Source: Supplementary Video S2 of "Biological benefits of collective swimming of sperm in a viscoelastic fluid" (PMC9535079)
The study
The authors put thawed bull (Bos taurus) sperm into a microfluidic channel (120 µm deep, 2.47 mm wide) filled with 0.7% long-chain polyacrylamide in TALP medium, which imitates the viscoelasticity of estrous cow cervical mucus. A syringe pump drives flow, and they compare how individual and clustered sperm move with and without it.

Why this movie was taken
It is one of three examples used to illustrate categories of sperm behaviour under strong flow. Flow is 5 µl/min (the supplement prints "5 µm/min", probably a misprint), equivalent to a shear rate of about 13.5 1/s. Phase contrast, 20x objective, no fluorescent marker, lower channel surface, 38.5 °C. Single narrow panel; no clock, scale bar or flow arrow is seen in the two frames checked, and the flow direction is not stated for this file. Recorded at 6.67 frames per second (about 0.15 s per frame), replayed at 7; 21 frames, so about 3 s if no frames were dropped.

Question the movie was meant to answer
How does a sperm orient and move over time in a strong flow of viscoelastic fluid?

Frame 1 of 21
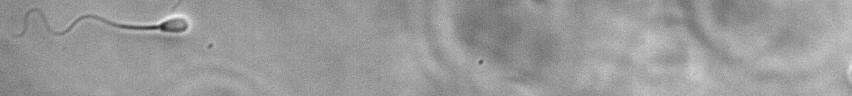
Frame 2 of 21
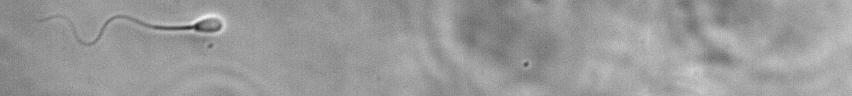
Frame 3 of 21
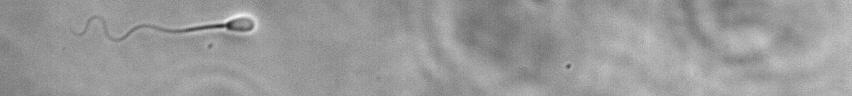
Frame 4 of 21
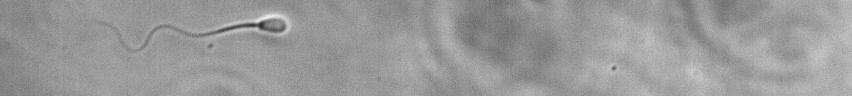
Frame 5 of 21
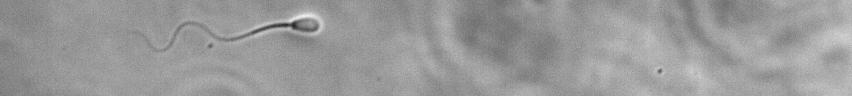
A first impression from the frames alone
The sampled bends creep tipward by most of a wavelength over the movie. The notes treat the near-repeats pair by pair; across the movie they form a trend. By eye, the first clear bend on one side lies about 2.5 head lengths behind the neck in frames 1-2, about 3.5 in frame 5, about 4 in frames 8-9 and about 4.5-4.7 in frames 19-20. It falls back mainly in frames 10-12 and again in frame 21. The opposite bend in front of it moves the same way. A typical single step is only a fraction of a wavelength. Two readings are possible. The beat may sit just above a whole multiple of the camera rate (near 6.7, 13.3 or 20 Hz), with phase jitter of roughly a tenth to a fifth of a cycle per frame. Or the tail may carry a genuinely slow wave. The 18 Hz quoted in the summary would give about 2.7 beats per frame and a steady backward slip of about 0.3 cycle, which is not seen, so this cell probably beats at another frequency. The slow creep also explains why the bends kept appearing on the same sides without a fixed asymmetry.

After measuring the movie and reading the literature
Slow tail creep is probably a strobe effect
In one bull sperm the tail bends seem to creep toward the tip by nearly one wavelength in three seconds, most likely because the camera sampled a much faster beat close to a whole number of beats per frame, although no fast film exists to prove it.

A swimming sperm sends bends from neck to tip many times a second. This camera took a picture about every 0.15 s, so any slow motion of the bends may be a strobe effect. The deciding test, fast filming, cannot be run here, so the mechanism below is inferred.

The first reader's observation is right for this cell. I traced the tail in all 21 frames. The first bend of one sign moves from 75 px behind the neck in frame 1 to 140 px in frame 20, retreating around frame 12 and again at frame 21. Fitted as a phase, the pattern advances 0.82-0.96 cycle by frame 20 and 0.64-0.83 by frame 21. Successive phases are far closer than in shuffled order (0 of 5000 shuffles as coherent).

The trend itself is not proven. The mean step is +0.035 cycle with a 95% interval of -0.03 to +0.10; a driftless random walk matches the net advance in 9% of runs at frame 20 and 22% at frame 21. If aliased, the beat is near a whole number per frame; "just above it" is not established.

A truly slow wave is unlikely but not directly excluded. It would travel about 6 um/s (scale inferred), while sperm in this fluid average 46.8 um/s, and it would have to reverse clearly in 3 of 20 steps. I could not measure this cell's speed relative to the fluid. Tail blur showed no sign of fast beating, but exposure was too short for that to count.

Three other cells were traced in the two other movies; none shows the strong pattern. One has a mean step of about +0.08 with weak coherence, one about -0.3 with borderline coherence, and one no coherence. This fits different beat frequencies folded by one camera only loosely. A steady 18 Hz predicts -0.30 per frame and does not describe the main cell.

Some scatter may not belong to the sperm. Two drifting particles speed up and slow down together (r=0.95, only four steps), pointing to uneven frame timing or pulsing flow. Regressing phase steps on particle steps did not settle it (p=0.13).

The source paper reports no beat frequency or tail phase; Fig. 5 shows three frames of this cell. The nearest paper opened gives bull slither sperm a beat-cross frequency of 17.5 +/- 2.3 Hz in thin fluid, well above what 6.67 frames/s can follow. The creep is real in the pixels but most likely a sampling artefact, useful as a warning against reading tail waves from this movie.

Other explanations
1. A genuine slow wave, k=0, about 0.24 Hz (about 5%). For: it fits the phase trace literally, the tail shows no consistent motion blur, and the tracer-clock slope is not significantly different from zero. Against: tracer smear of only about 1.2 px implies an exposure of order 4 ms or less, so the blur test is weak; the wave-speed argument above, which assumes this cell swims at about its population's speed (its own speed relative to fluid was not measured, because flow carries it); repeated tip-to-base reversals. 
2. Exactly integer frequency with phase diffusion and no drift: a version of aliasing, not excluded (9-22% by resampling). 
3. Real change of waveform or frequency along the movie: possible contribution, since phase variance grows with lag (0.018 at lag 1 to 0.056 at lag 8); inseparable here. 
4. Tracing, drift or repeated-frame artefact: rejected. 
5. An 18 Hz steady beat: predicts -0.30 cycle/frame, outside the interval for this cell, so excluded as its steady mean. The V3 second cell has a step of about that size, so 18 Hz is not excluded for sperm in general.

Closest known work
Nearest: PMC4667638 (opened by keyword): bull slither swimmers, beat-cross frequency 17.5 +/- 2.3 Hz at 2 mPa.s; such a beat would be aliased at 6.67 frames/s. It differs in thinner fluid, no flow and 50 frames/s. PMC5466690 (opened): same group and 0.7% LC-PAM; planar slithering at 46.8 um/s, imaged at up to 180-190 frames/s; the passages read give no beat frequency in Hz and no stroboscopic creep. PMC7616081 (opened): noisy interbeat intervals in Chlamydomonas, so beat jitter is known; other organism. PMC7353979 (opened by keyword): bovine waveform digitisation; the keyword passages gave no frequency. PMC7692530 (search listing only): frame-rate optimisation for donkey sperm motility. What is left as new: only the measured per-frame phase remainder and scatter of one cell, not a biological finding.

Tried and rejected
Tests the claim needs: fast filming (cannot be run); centreline phase fit (run, confirms the creep); shuffled-order null (run, steps are coherent); driftless random-walk null (run, against a proven drift); other cells at the same rate (run, 3 cells, mixed). Used passive tracers as an internal clock to recover the true frequency: slope too noisy (0.9-1.3 +/- 0.7-0.9, p 0.13-0.21). Used tail motion blur to test for fast beating: width at bend tips and steep segments 2.91 vs 2.91, 2.88 vs 3.14, 2.98 vs 2.94 px, no consistent excess, inconclusive because exposure is short. Plain PCA phase was replaced by an iterated two-mode fit; both gave about one cycle by frame 20. V3 main-cell frames 9 and 27 and V3 second-cell frame 37 crossed debris rings and were dropped; the V3 second cell needed re-alignment at the neck, so its values are approximate.

